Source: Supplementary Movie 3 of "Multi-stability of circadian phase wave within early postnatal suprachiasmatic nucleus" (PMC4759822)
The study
The authors culture coronal brain slices from 2-3 day old PER2::LUC knock-in mice, whose bioluminescence reports the level of the clock protein PER2, and image the SCN for days to weeks to follow its daily rhythm across the tissue, with temperature pulses or drugs as perturbations.

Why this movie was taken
It tests the long-term effect of blocking spiking, and so synaptic communication between cells, with 0.5 µM tetrodotoxin (TTX, a sodium-channel blocker). In the matching figure, day 0, 0 h is when the medium was switched to TTX; the movie clock appears to be the same. One SCN is shown, in one panel. Colour appears to be the phase of the local PER2 rhythm (a cyclic scale, 0 to 2π, computed from smoothed, detrended traces), not brightness; no colour key is given. Each square is a binned grid point, not a cell. Images were taken every 10 min; movie frames are probably about 30 min apart. Medium was changed every 2-3 days and the images realigned. Printed clock: 0 d 0 h to 9 d 23 h. No scale bar.

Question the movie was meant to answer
How, if at all, does the spatial pattern of circadian phase across the SCN behave over days in TTX?

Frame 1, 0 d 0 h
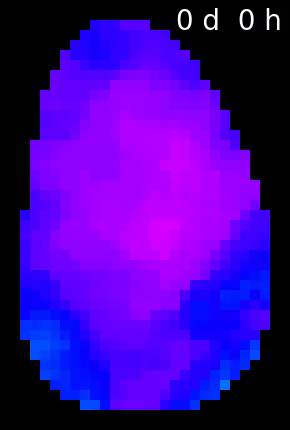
The SCN is a network of thousands of neurons, each with its own clock: CLOCK and BMAL1 drive Per and Cry transcription, and PER and CRY proteins return to repress it over roughly a day. PER2::LUC reports the protein arm of that loop. From other work, individual cells differ in period and hold together through firing-dependent release of VIP, GABA and other transmitters, yet they do not all peak at once: PER2 rises in regional sequence, a daily phase wave. TTX blocks the sodium spikes behind most of this signalling while leaving the intracellular loop able to run, so the experiment asks whether the phase map holds, drifts or breaks up as cells lose their neighbours' timing cues.

At the switch to TTX the SCN is still ordered, and the map is probably the legacy of intact coupling. Neighbouring regions share similar phases, grading from a broad central territory to a distinct phase along the flanks of the wider, probably ventral, end and more mildly at the narrow tip. If the scale is a standard hue wheel, the extremes differ by about a quarter cycle, some 5-6 h. Without a key, I cannot say whether centre or margin leads. Binning and smoothing hide cell-to-cell scatter.

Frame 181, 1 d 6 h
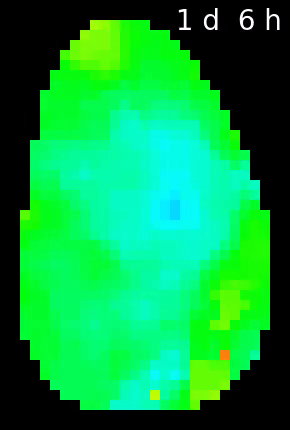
The SCN keeps cycling after its spikes should be silenced. The whole tissue passes through one full phase cycle in about a day and is well into a second, as expected if the PER/CRY loop needs no firing to turn over. The map's order of progression now settles what I could not say before: the flanks and narrow tip lead, and the central territory reaches each phase later. Against the tip, the centre's lag has grown from about 2-3 h to 6-7 h.

The sequence survives the first day, so the wave does not depend on fresh spike-borne cues each cycle. Inherited phase differences between clocks with similar periods could carry it; residual non-spiking coupling is another possibility.

The pattern is loosening, though. One flank of the wide end loses much of its lead, while the opposite flank gains an hour or two and becomes patchy. Regional period differences, no longer corrected by neighbours, would do this. The few isolated, sharply discordant grid points are probably phase-estimation failures in weak rhythms, since the map shows no amplitude.

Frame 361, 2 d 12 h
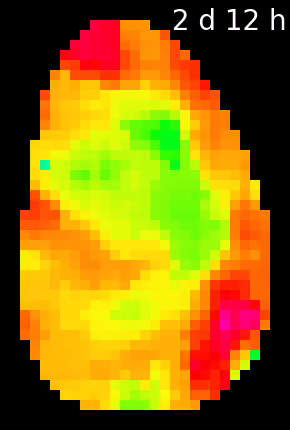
The SCN completes another cycle in roughly 24 h, but its regions are drifting apart. The early flank and narrow tip pull further ahead of the central territory, widening the spread from about 6 h to some 8-10 h between extremes. The gap grows over the interval without any abrupt jump, which points to regional period differences accumulating each cycle: margins faster, centre slower. A change in waveform after detrending could contribute.

This is not random scatter. The leading and lagging regions keep their places, so the old wave is stretched more than erased. Where an early wedge from the other margin cuts inward, the core becomes sharply set off from a smaller late island in the wide end. Neighbouring clocks probably share similar intrinsic periods, or some non-spiking coupling keeps local groups together; binning would also hide scatter between cells. The discordant points persisting at one edge of the wide end remain doubtful.

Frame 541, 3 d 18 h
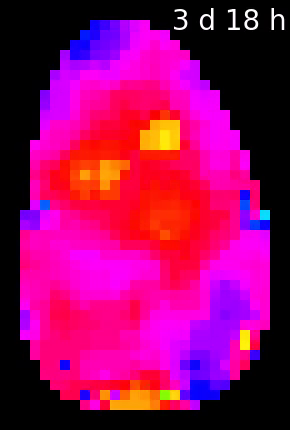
The SCN runs through another cycle in about 24-25 h, and the broad phase map hardly changes: compared at matching points one cycle apart, the margins and narrow tip still lead most of the core by roughly 4-6 h. My earlier picture of steady widening was too simple, because the spread also swells and shrinks within a cycle, probably through regional differences in PER2 waveform. Most regional clocks now seem close in period, or some non-spiking coupling holds them.

Coherence fails locally instead. One small late patch in the core, toward the narrow tip, loses any consistent phase midway through the interval, its grid points taking scattered values, then recovers, again some 3 h or more behind its surroundings. A rhythm too weak to assign a phase, perhaps because out-of-step cells cancel within each grid point, would do this; a medium-change artefact is possible. Discordant points also multiply along the margins, especially at the wide end, probably where rhythms are weakest.

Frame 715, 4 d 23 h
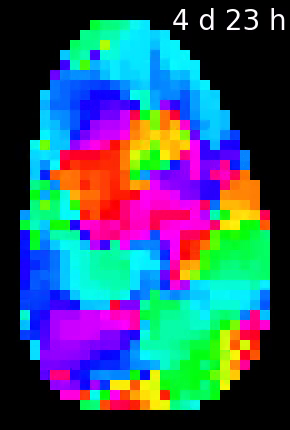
The SCN's regional clocks are now clearly running apart. One cycle earlier (3 d 23 h), the margins led the latest core by roughly 6-8 h; at the matching point now they lead by about 12 h, so parts of one tissue are nearly in antiphase. The gap widens progressively, and comparing matched points argues against waveform alone. Periods had agreed within an hour or two over the previous day. Over these 24 h the narrow tip gains about 2 h and the early bands of the wide end 3-5 h, while the late core loses 2-4 h and the small late patch more. That implies local periods from about 20-22 h to 26-28 h, if the phase estimates hold.

The break is into territories rather than cell-by-cell noise: the core gains steep borders, and the wide end splits into early regions and a late island, each internally similar. Local coupling or shared intrinsic period could explain this. Where the small late patch meets the core, widely different phases crowd together, so the summed rhythm there is probably weak and its phase unreliable. A medium-change effect remains possible.

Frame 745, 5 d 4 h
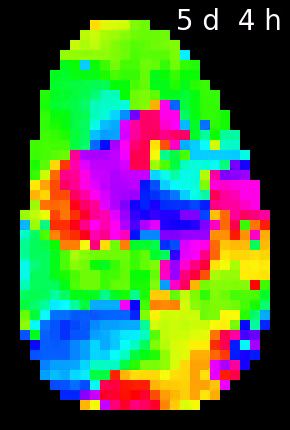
The SCN's regional clocks keep turning at similar average rates over these 5 h: most territories advance by about 4-6 h of phase, so the narrow tip and late core stay near antiphase. The divergence seen over the last day, some 4 h between tip and core, would add less than an hour here. With phases spread round nearly the whole cycle, "leading" and "lagging" lose much of their meaning.

The crowded junction beside the small late patch is more ordered than I described. Phases there run in sequence around two points of opposite handedness, one on each side of the patch, and each phase shifts from sector to sector over the interval, like a pair of rough rotors. Drift of independent clocks could produce this pattern, since a patch that slips a cycle behind its surroundings must be bounded in this way; a truly coupled rotating wave is not shown. The summed rhythm at each centre is probably weak.

Along one flank of the core, border points advance by some 8-11 h, turning a sharp step into a gradient, while a strip along the core's edge toward the wide end advances only 0-3 h. Mixed rhythms or a local waveform difference could make phase race or stall there, so it need not mean faster or slower clocks.

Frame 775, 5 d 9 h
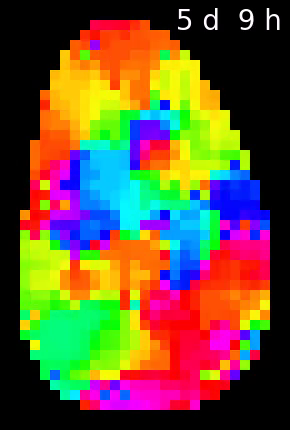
The SCN keeps its broken phase map while every region cycles on. Over about 5 h the narrow tip advances by about 5 h of phase, its outer edge by only 3-4 h, and the late core by about 6 h, so the core gains roughly an hour on the tip although both stay near antiphase. Because the core lost ground when compared cycle to cycle, this is more likely a waveform difference than a truly faster clock.

The rotor-like junction persists: its sectors keep their order and each phase shifts on by roughly a fifth of a turn, as a day-long cycle predicts. Phases also circle points of opposite handedness where the core meets the early territory of the wide end. Such pairs arise when a phase map shears, and fixed phase offsets would suffice, so they do not prove coupling.

The core's outer flank advances some 6-7 h, but its outermost points end scattered. That supports weak or mixed rhythms there, possibly cells of differing phase cancelling.

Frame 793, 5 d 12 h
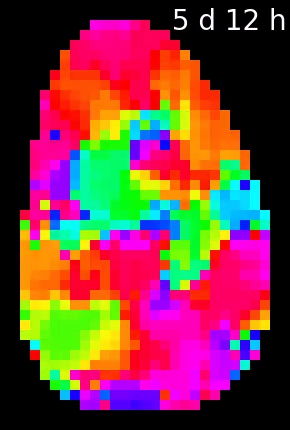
The SCN stays broken into regional clocks: most territories advance by about 2.5-3.5 h of phase in these 3 h, and the narrow tip and late core remain near antiphase. The core keeps gaining slightly on the tip, by about half an hour, much the same rate as before; a waveform difference could still explain it.

The main change is inside the core. Its arm reaching toward the wide end had lagged the main body by about an hour, but advances some 6 h and moves an hour or so past it. A strip between arm and main body advances only about 1 h and has mixed phases, and the core's ragged outer flank jumps unevenly. The arm's shift is gradual, so it is probably not an artefact of a medium change. Renewed coupling could move these cells, but it would not push the arm past the core as readily as a differently shaped PER2 trace or mixed rhythms along the border; if waveform is responsible, the lag should reopen later in the cycle.

The core and the adjoining early territory do not merge. A narrow band of intermediate phases still separates them, possibly where each grid point sums opposing cells. The rotor-like junction keeps its sector order, as fixed offsets would allow.

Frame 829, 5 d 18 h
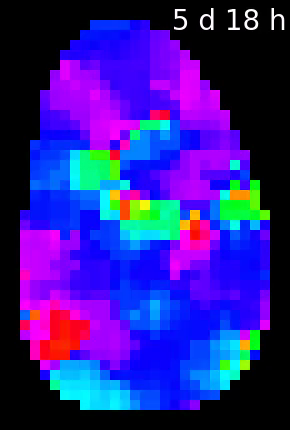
The SCN pulls together outside the core while the late core itself stops behaving as one regional clock. Over these 6 h most territories advance by about 5-8 h of phase and come within 2-3 h of one another; the length of the tissue's mean phase vector, 1 for perfect alignment, rises from 0.40 to 0.73. The main core instead slows after some 3 h, then runs backward and ends near its starting phase, so the tissue that had opposed it catches up and it is now several hours ahead. A PER/CRY loop is unlikely to reverse, so the summed PER2 rhythm there has probably become too weak or mixed to assign a phase. Cells cancelling one another, or damped clocks, could cause this; in other explants in TTX, some cells keep cycling while others slowly or rapidly lose rhythm (PMC3510091). The map cannot distinguish them.

The coherent core also shrinks to a small block. Its lower outer edge quickly takes on its neighbours' phase, while its inner edge breaks into mixed values. The arm toward the wide end advances about 13 h, approaching the surrounding phase. Its lag did not reopen as a waveform effect predicted, so mixed rhythms or local realignment now seem likelier. The change takes hours, which argues against a sudden handling artefact, though not against a slower response to a medium change.

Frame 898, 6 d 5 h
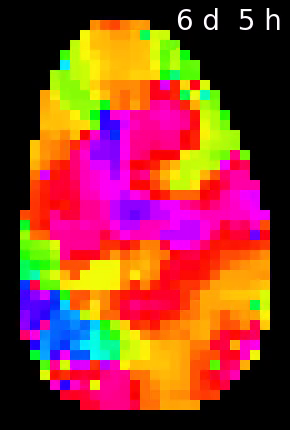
The SCN draws close to alignment, then begins to loosen again. Nearly the whole tissue runs fast, about 13-17 h of phase in 11 h, and its alignment peaks near 5 d 23 h (mean phase vector about 0.76) before falling to about 0.6. The core recovers an organised rhythm, but in reversed order: the tip advances about 14 h and the core as much or more, ending roughly 6 h ahead. Because it had been in antiphase and then stalled, it may really be 18 h behind, nearly lapped by the tip; phase alone cannot count lost cycles.

The mixed values and rotor-like junction around the core vanish within about 4 h, leaving a gradient from early core to late flanks, with a late notch on the core's far side. That weakens any idea of a self-sustaining rotating wave. Drifting clocks whose summed rhythm regains strength would do this; so might partial realignment by non-spiking coupling. A medium change could shift every region at once, and in other SCN slices TTX enlarges the shifts that medium exchange causes (PMC6170461).

One marginal territory of the wide end does not join. It stalls and scatters midway, shrinks, then regains ordered phases and ends near antiphase with its neighbours, with phases circling its ragged border. Weak, mixed rhythms probably occupy that border, so the tissue is only partly reordered.

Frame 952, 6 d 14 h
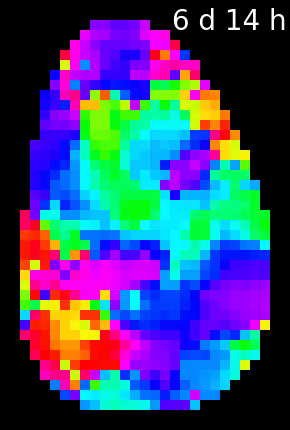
Most of the SCN's regional clocks keep near-normal time, advancing about 8-11 h of phase in 9 h, but the tissue is fragmenting again rather than completing its recovery; its mean phase vector shrinks from about 0.6 to below 0.4.

Along the core's outer flank near the narrow tip, local rhythm advances only about 3 h and scatters. Neighbours on either side move on, so phases now circle points between core, flank and tip. The reordered gradient from core to flank therefore held only briefly. Such a point can form by drift where summed rhythms are weak, so it does not show a coupled rotor. The late notch in the core keeps its roughly 6 h lag while the points joining it to that flank change phase, leaving an island.

The discordant margin of the wide end cycles coherently, gaining about 3 h on most neighbours. It now trails the nearest tissue by about 4-8 h, but its centre stays near antiphase with the middle of the wide end. Its outermost points race ahead to match it, suggesting mixed rhythms there. A faster local period or a waveform difference could explain its gain; realignment is unproven.

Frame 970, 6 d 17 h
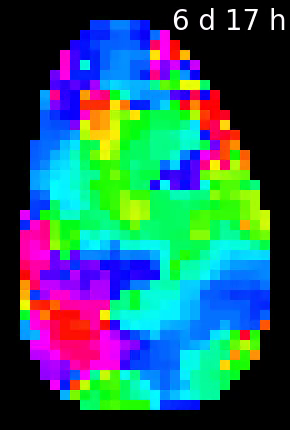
The SCN's regional clocks mostly keep time, advancing about 2-4 h of phase in 3 h, but contact zones between them remain unstable and the tissue is near its least aligned for this cycle. The core's outer flank near the narrow tip, which had slowed, still lags its neighbours' pace, advancing about 2 h, and parts of it hardly move. It stays far out of step with the core, and phases still circle between core, flank and tip.

At the core-tip border, a strip that had shared the flank's phase scatters and largely ends near the tip's. Because a clock would need to jump many hours to do this, the summed rhythm there probably changes which cells dominate it; true resetting is less likely. The core's inner corner stays nearly in antiphase with the adjoining tip, another place for cancellation.

The late notch keeps its lag of 6 h or more while losing a few edge points. In the wide end, the discordant margin gains nothing further: it lags its nearest neighbours by a few hours, but its centre remains near antiphase with the middle of that end, so reordering stays incomplete.

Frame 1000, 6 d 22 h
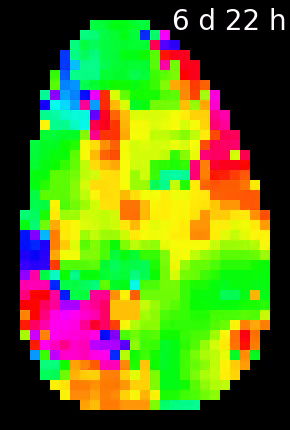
Most of the SCN advances by about 5-6 h of phase in 5 h, and its mismatched territories lose ground through shifts at their edges, so the tissue as a whole tightens (mean phase vector from about 0.4 to 0.57). The core's outer flank near the narrow tip advances only some 1-2 h, so the core gains on it and their gap falls from about 10 to 5 h. As scattered points between them settle into a gradient, phases no longer circle between core, flank and tip. This flank has now run slow for most of a day, but its phases are ragged, and mixed or weak summed rhythms fit as well as a long local period. At the core's inner corner, which is also slow, phases still circle.

The wide end's discordant margin shrinks while its centre advances about 2-4 h and stays near antiphase with its neighbours. Its former border toward the core gains some 8-9 h and joins them. Nearby borders bridge the gap through opposite phase sequences, as expected where each grid point sums opposing cells. Local realignment is possible, but the antiphase centre argues against tissue-wide resynchronisation.

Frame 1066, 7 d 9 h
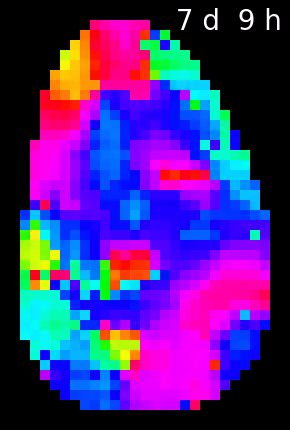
The SCN's main regional clocks mostly keep time, advancing about 10-12 h of phase in 11 h, while the mismatched zones move from place to place. Tissue-wide alignment first tightens, peaking near 7 d 2-3 h (mean phase vector about 0.64), then loosens to about 0.54, so this is a passing swing within the cycle. The wide end's discordant margin slows to about 8-9 h. Its gap with the middle of that end falls from about 10-12 to 9 h, and it now grades into the nearby outer tissue.

Its inner tip keeps ordinary pace and splits off, leaving a small spot with phases circling its edge. A late band between this margin and the core breaks up midway: its outer part races some 20 h through scattered values, while its inner part stays as an island lagging the core by 8-9 h. No single PER/CRY loop plausibly runs that fast, so mixed or weak summed rhythms there are likelier.

The core's inner corner loses its scatter within hours, and phases stop circling there. Meanwhile the tip's outer edge gains about 3 h, nearing antiphase with the tip. Local realignment remains possible, but tissue-wide resynchronisation is not shown.

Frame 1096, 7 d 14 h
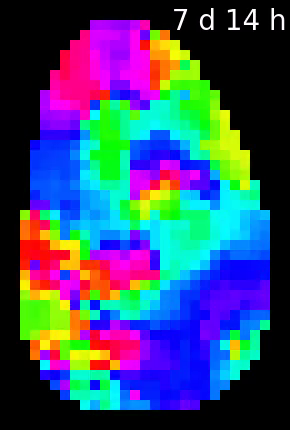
Most of the SCN keeps near-normal time, with core, flanks and wide end advancing about 4-6 h of phase in 5 h, but the tissue falls further out of step, its mean phase vector dropping from about 0.54 to 0.3. The narrow tip gains only about 3 h, so its lag behind the core grows from roughly 6 to 8-9 h. PER2 waveform may explain this; a long local period would also.

New disorder appears inside the core. Just beside the late notch, core points gradually run ahead, advancing about 12 h, while the notch itself keeps cycling, if slowly. Core-like phases now flank it on both sides, with nearly a full cycle compressed across it and phases circling its ends. No clock plausibly doubles its speed, so opposing cells probably cancel in the summed rhythm there.

The island between the core and the discordant margin slips to about 10 h behind the core. Intermediate points advance about 10 h and rejoin it to that margin, so its isolation was brief. Mixed rhythms changing dominance fit better than renewed coupling, though local realignment remains possible.

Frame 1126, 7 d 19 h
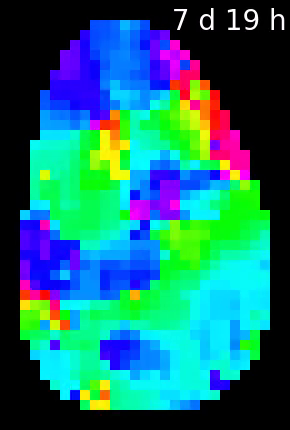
Most of the SCN keeps cycling, with core, flanks and wide end advancing about 3.5-5 h of phase in 5 h, while several late territories close on them and the tissue tightens again, its mean phase vector rising from about 0.3 to 0.6. The upper part of the discordant side and the band beside the core advance some 6-8 h. As the mixed points between them race about 12 h, they fuse into one smoother region only about 5-8 h behind the core. The lower margin does not speed up: its rhythm loses a common phase, advances an hour or two, slips back and scatters, and much of it then adopts the neighbouring phase, as expected if the dominant cells in a mixed rhythm change. A small late spot in the wide end halves its lag, to roughly 4 h.

Beside the notch, the points that had run ahead advance another 8-13 h and join it, so the compressed full cycle was brief; the notch itself keeps pace. The narrow tip gains about 5 h, supporting a waveform cause for its slowdown. A strip at the core-tip border stays near antiphase with the tip.

Local coupling could explain the convergence, but two earlier tightenings within the past two days soon failed, so drifting clocks and waveform differences remain possible.

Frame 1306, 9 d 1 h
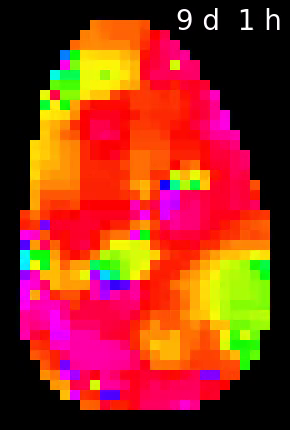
Over 30 h the SCN runs through about one and a third cycles, and its alignment swings rather than simply improving. The mean phase vector rises to 0.74 near 8 d 1 h, falls to 0.60 near 8 d 11 h, and returns to 0.80 near 8 d 23 h. Similar swings have come about once a day since day 6, and the recent tight phases fall near the same part of the cycle. A shared PER2 waveform, a baseline offset after detrending or glow common to all grid points could pace them, and one medium change every 2-3 days would not. Compared peak to peak, the gain in order is small.

The core advances about 32-33 h of phase; the narrow tip gains some 3 h more, cutting its lag to 2-4 h, while the tip's outer edge loses most of its lead. Non-spiking coupling could align these clocks, but so could drift, and smoothing near the record's end may exaggerate it. The opposite flank of the wide end departs smoothly, its lag growing from 2-3 to about 5 h, as a longer local period would predict.

Below the discordant margin, an early wedge races some 27 h of phase in 15 h, nears antiphase, then dissolves within about 5 h to only a few hours ahead. No PER/CRY loop plausibly does that, so cancelling or weak summed rhythms are likelier. The margin scatters and its band shrinks to an island beside the core; the late notch breaks up and partly leads.

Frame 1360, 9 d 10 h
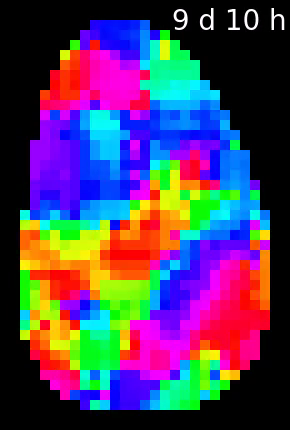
The SCN's recent convergence fails: within 9 h, regional phases again fill the whole cycle, and the mean phase vector falls from about 0.8 to 0.2. Much of the core, the tip end and one flank near the tip still keep near-normal time, advancing about 8-11 h of phase.

The failure centres on the discordant side of the wide end. Tissue there moves gradually ahead, gaining several hours within the first 3-5 h, then advances some 13-19 h in all, ending 8-11 h ahead of its neighbours toward the tip. The island beside the core stalls midway and gains only about 4 h, so the sector laps it and they end at similar phases; this is not synchrony. A mixed-phase band now extends from them through the old notch. Meanwhile the opposite wide-end flank gains only about 6-7 h, as a long local period or waveform difference would allow.

No PER/CRY loop plausibly doubles its speed, so weak or cancelling summed rhythms are likelier, and phase estimates become less reliable near the record's end. The loosening follows the daily swing of recent days but goes deeper, so the convergence before it was not lasting realignment.

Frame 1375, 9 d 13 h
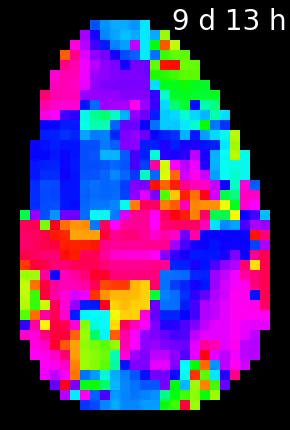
Most of the SCN's regional clocks keep time, with tip, opposite wide-end flank and small late patches advancing about 2.5-3 h of phase in 3 h, but two large territories now oppose each other. In the wide end, the racing sector returns to about 3-4 h and fuses smoothly with the island beside the core. Its near-normal pace argues against a lasting fast clock. The block just tipward barely advances and slips back in places, so the steep border between them widens from about 9-10 h to near antiphase, and "ahead" there loses meaning.

The mixed band through the old notch partly joins the fused region as its later points advance some 5 h. Between that region and the opposite flank, bridging phases switch from one side of the cycle to the other, which implies apparent backward steps. Summed rhythms from opposing cells would do this. Merging by local coupling is possible, but tissue-wide resynchronisation is not shown, and estimates near the record's end remain less certain.

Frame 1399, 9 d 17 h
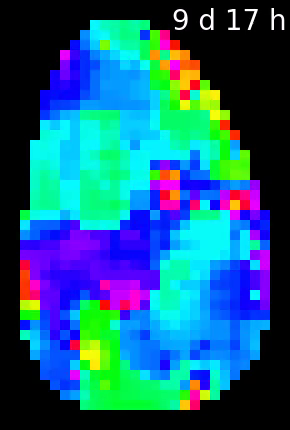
The SCN's large territories partly close ranks again, mostly because late regions speed up; the mean phase vector climbs from about 0.4 to 0.6. In about 4 h the tip and the block below it advance some 4 h of phase, so that block's near-stall was brief. The fused region beside it advances 5-8 h, most at their shared border, cutting the gap from about 8-12 h to 6-8 h. The wide end's outer margin next to it gains 7-8 h, and the opposite flank about 5 h. Most of the mixed band beyond the core races 8-10 h and joins its neighbours, leaving a few scattered points.

One wide-end patch advances only about 1 h while the bottom margin gains 5-6 h and merges with it. Together they remain near antiphase with the adjoining flank, so synchrony is incomplete.

Such doubled rates suggest mixed rhythms changing dominance rather than faster PER/CRY loops. Non-spiking coupling could help, but earlier convergences failed, and estimates near the record's end are weak.

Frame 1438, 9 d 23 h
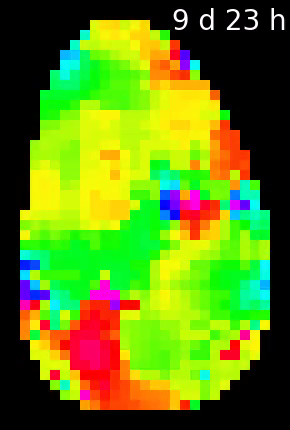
The SCN ends its tenth day in TTX still cycling, with most large territories drawn together but not synchronised (mean phase vector about 0.7). Over 6 h the tip and the block below it advance about 6-7 h of phase, while the later fused region gains 8-9 h, trimming their gap from 6-8 to 4-5 h. The wide end's outer margin gains about 10-14 h. Its early patch advances 5-8 h, so it now leads that margin by 4-5 h, and their near-antiphase was brief; it stays 8-10 h from the fused region. Beside the old notch, scattered phases sort into a compact spot, circling nearly a full cycle, where opposing cells probably cancel.

This tightening comes about a day after the last one, at much the same part of the cycle, so a shared waveform or baseline effect may pace it. Drift, mixed rhythms, end-of-record smoothing or non-spiking coupling could also contribute. Across the movie, PER2 cycling outlasts spiking, but the original phase order does not: it stretches, fragments and repeatedly re-forms in part. That fits spike-borne signals normally stabilising the map, though one slice without its own control cannot prove it.

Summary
Each SCN neuron runs its own PER/CRY feedback clock, and in other work firing-dependent transmitters keep these clocks in a stable sequence. At 0 d 0 h the slice shows that order: graded phases spanning roughly 5-6 h (assuming a standard hue scale), with later progression showing that flanks and narrow tip lead the core. In TTX, PER2 cycling continues about daily for ten days, so the loop does not need spikes. For three days the old wave mainly stretches; the tissue's mean phase vector (1 for perfect alignment) slips only from 0.96 to about 0.9. It then collapses to about 0.2 by 5 d 3 h, as regions run at different rates and phases fill the cycle, mostly as internally similar territories. The core loses assignable phase at 5 d 18 h while the rest pulls together, then returns ahead of the tip. From there alignment swings about once a day: tight near 5 d 23 h, 7 d 2 h, 8 d 1 h and 8 d 23 h (0.64-0.80), loose between, down to 0.18 near 9 d 10 h. It is rising again, to about 0.7, at 9 d 23 h.

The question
The movie answers partly. It shows clearly that the spatial phase pattern is not maintained in TTX: the smooth map at 0 d 0 h is gone by 5 d 4 h, is differently arranged at 6 d 14 h and 7 d 19 h, and is not restored at 9 d 23 h. Change is gradual over the first three days and fast over the next, and the tissue becomes shifting regional patches more than uniform scatter: neighbouring grid points stay similar even when the whole is least aligned, though binning and smoothing help. It does not decline steadily toward randomness. The movie alone does not establish cause: it has no untreated control or washout. In the paper's Movie 2, which is not described as TTX-treated, a map scrambled by a temperature pulse settles within about four days into near-perfect alignment that lasts, a recovery not seen here. In other SCN explants, 0.5 µM TTX lets single cells drift apart, some losing rhythm, and washout restores synchrony (PMC3510091). Medium changes remain a concern, because TTX enlarged the shifts they cause in adult slices (PMC6170461). Binning hides single-cell desynchrony.

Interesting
First, regional clocks seem to differ in pace. Over 3 d 23 h to 4 d 23 h the tip gained about 2 h and parts of the wide end 3-5 h, while the late core lost 2-4 h, implying local periods from about 20-22 to 26-28 h. I am moderately sure of the divergence, less of the periods, which did not persist as fixed rates. Single-cell imaging of dispersed or microdissected regions would test intrinsic differences.

Second, alignment swings about daily from day 6, and from day 7 the tight phases fall near the same part of the cycle. The swing is clear; its cause is not. A shared waveform, a detrending offset or scattered light common to all points could produce it without any coupling; medium changes every 2-3 days could not set a daily rhythm. Non-spiking coupling is possible, with low confidence. Raw traces with amplitude, compared with uncoupled-clock simulations, and gap-junction or VIP-receptor blockers in TTX, could separate them.

Third, phases circle a pair of opposite-handed points flanking the small late patch from about 4 d 18 h until the core rhythm fails late on day 5, and again beside the old notch at 9 d 23 h. The pattern is clear, but a coupled rotor is doubtful because drift and cancelling rhythms suffice. Amplitude maps with cellular resolution would distinguish these.

